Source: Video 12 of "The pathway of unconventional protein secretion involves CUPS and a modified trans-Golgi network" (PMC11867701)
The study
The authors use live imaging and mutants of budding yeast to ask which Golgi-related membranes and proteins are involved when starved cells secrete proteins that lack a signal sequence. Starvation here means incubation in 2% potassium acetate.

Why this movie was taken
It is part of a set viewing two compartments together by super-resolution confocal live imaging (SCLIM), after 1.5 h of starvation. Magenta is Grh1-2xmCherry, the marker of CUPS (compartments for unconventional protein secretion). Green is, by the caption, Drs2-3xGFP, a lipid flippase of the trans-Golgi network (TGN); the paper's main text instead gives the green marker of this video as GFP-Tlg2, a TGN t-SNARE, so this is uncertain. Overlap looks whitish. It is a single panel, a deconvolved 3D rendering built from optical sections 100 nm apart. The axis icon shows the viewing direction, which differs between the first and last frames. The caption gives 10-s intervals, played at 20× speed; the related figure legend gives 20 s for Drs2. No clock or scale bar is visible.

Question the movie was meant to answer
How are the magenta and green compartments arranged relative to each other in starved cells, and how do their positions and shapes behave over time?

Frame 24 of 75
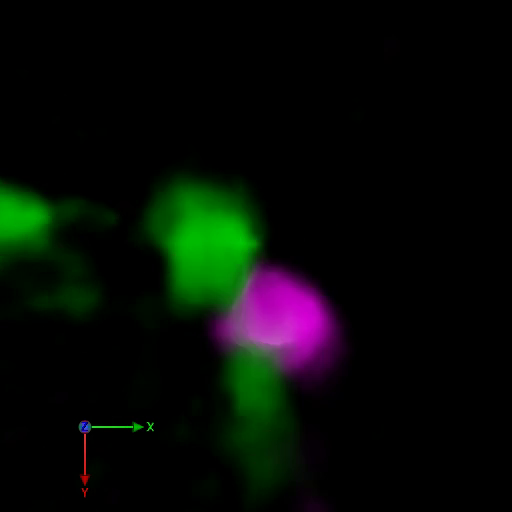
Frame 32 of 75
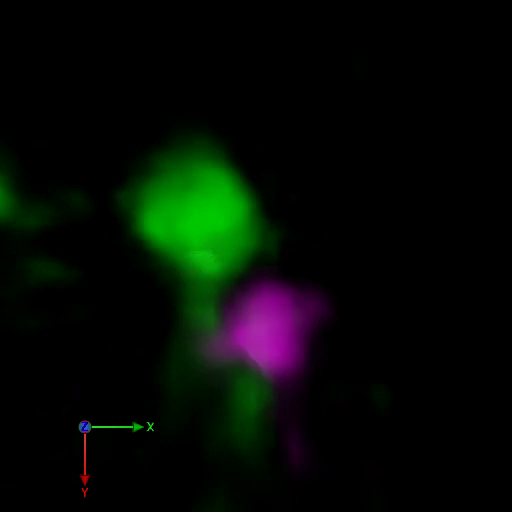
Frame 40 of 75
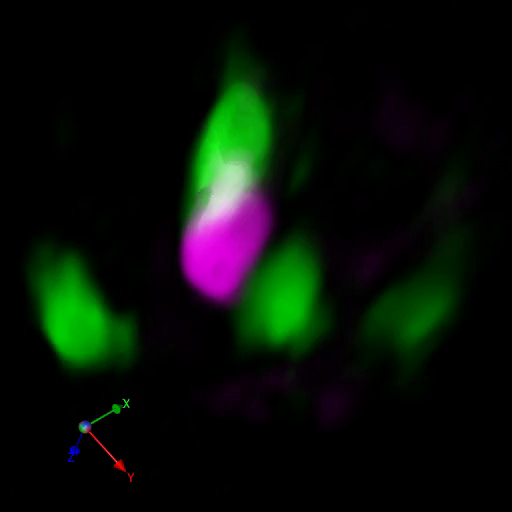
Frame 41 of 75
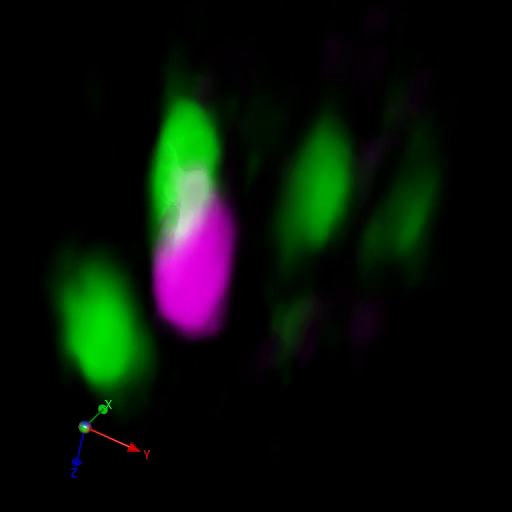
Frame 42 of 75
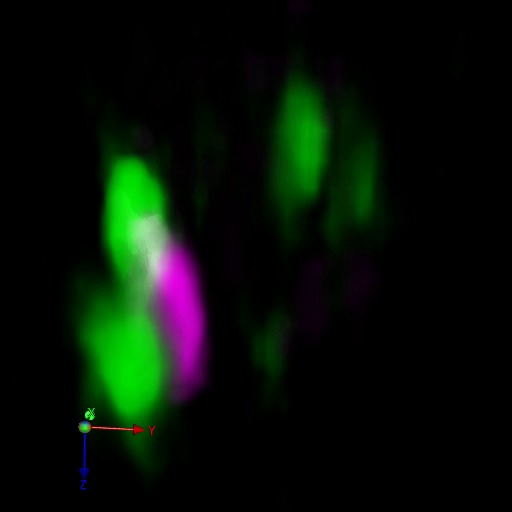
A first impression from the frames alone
The CUPS repeatedly lets go of and regains the same TGN body, with near-regular spacing. Seen: dark gaps open and close three times after a long period of continuous contact, and each also appears from the side. In the first view the gaps begin at frames 26, 29 and 32, three steps apart, and contact returns within one or two steps. Established: CUPS form on starvation and Golgi cisternae are separate and mobile. Inference: a bistable touch-and-go contact (kiss-and-run-like exchange, weak tether or elastic confinement) fits better than a fixed shared domain. The even spacing rests on only three events and is undersampled, so it may be chance.

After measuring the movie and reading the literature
Two yeast compartments part and touch again repeatedly
In one starved yeast cell, the compartment used for unconventional secretion lay against a large neighbouring Golgi body for several minutes, then visibly drew away from it and came back three times, with no detectable rhythm and with movements about as large as those between Golgi bodies that are not partners.

First, what could not be tested: raw 3D distances, faster imaging, tether mutants and exchange of material. Whatever causes the behaviour below is therefore untested.

In starved yeast, Grh1 gathers into CUPS and the trans-Golgi network is reduced to a few large bodies. This movie follows one CUPS beside one such body, apparently as one 31-point recording shown from above and then from the side (offsets between the bodies agree, r=0.84).

Seen: in this 1 of 1 pair, the bright bodies part three times and come back three times. With each outline drawn at half its own peak, gaps of 10 pixels or more fall at the same steps in both views: 19, 22 and 25-27. Viewing angle cannot explain this, and fading of the red label is not enough, because contact returns while red is dim. Against a clean story, red fading does correlate with gap size, step 24 is only near-contact, slight side-view gaps begin at step 14, and a faint green strand still runs beside the CUPS in two gaps. So loss of contact is shown for the bright bodies only.

The even spacing is not supported: no lag stands out, and chance gives it in 12-33% of cases.

A special bistable or kiss-and-run contact is not supported either. Step changes between CUPS and TGN (SD 14.6 px) are not detectably larger or smaller than between the TGN body and a non-partner neighbour (12.1 px; p=0.45). This control is weak: one neighbour, one axis, 24 steps, and that neighbour never touches, so it compares movement and not contact. Jostling of crowded bodies is the simplest reading (inference, about 65%); a weak link remains possible.

Repeats: none of the four other movies opened shows it for a large body. In Video 11 a close pair parts without return. Videos 13 and 14 appear to view one cell twice; its pair also parts for good, though the authors label what appears to be this CUPS 'Free'. Video 16 is too crowded.

The paper already reports numerous transient contacts, and Fig. 7B, from this pair, shows overlap vanishing and returning earlier on. It stops at 280 s, before these events; Figs. 1, 4, 8 and S4 do not show them. Related brief contacts are known for CUPS with Snf7 and for Grh1 membranes with ER exit sites. What is left as new is a single-pair count of three regained contacts. The marker and frame interval must be settled too, since the paper contradicts itself on both.

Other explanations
1. Weak tether or residual green strand pulling the pair back (about 18%). For: dim strand at k19 and k25; the paper describes a TGN tubule collared by CUPS in this pair; three returns to the same partner. Against: no bright link in side view; CUPS-TGN spread is no smaller than the non-partner spread. Untested: mutants.
2. Kiss-and-run exchange or bistable contact (about 5%). For: hug-and-kiss precedent. Against: gaps grade continuously (0-10 px values at k14-24); no exchange measured; 10- or 20-s sampling.
3. Fading, deconvolution or threshold artefact, with contact continuous below threshold (about 12%). For: gap correlates with red peak; rendered data only; dim overlap at k19, k25. Against: peak-normalised gaps agree at the same steps in both views; contact returns while red is dim.
Viewing-angle illusion: excluded, dark gap in both projections.

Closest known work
Nearest: PMC11867701 (source, opened): same movie and kind of event, transient CUPS-TGN contacts. Left as new: only that this one pair parted and rejoined 3 times after 280 s.
PMC4868542 (Curwin 2016, opened by passages): Grh1/CUPS and Snf7 compartments 'periodically contacted and/or coalesced', 17 events of 10-20 s in 17 different cells; different partner, one event per cell.
PMC10950332 (Tojima 2024, opened by passages): Grh1-positive ERGIC hug-and-kiss toward ER exit sites for 2-3 s, yeast SCLIM; different partner, growing cells.
PMC7322076 (abstract only, not opened): plant Golgi captures and releases ER exit sites.

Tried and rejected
Rejected: near-regular rhythm; projection illusion; fading as sole cause; strictly gap-free contact before k19 (side-view 4-9 px at k14-18). My first control included non-consecutive steps; redone with matched consecutive steps, same conclusion. The correlations of spacing with CUPS and TGN motion (0.66, -0.76) share terms and are not used as evidence. Limits: k0 side-view TGN merges with the left body; neighbour tracked in 27 of 31 frames; v13 measured at 16 display steps; v14 and v16 by eye only.

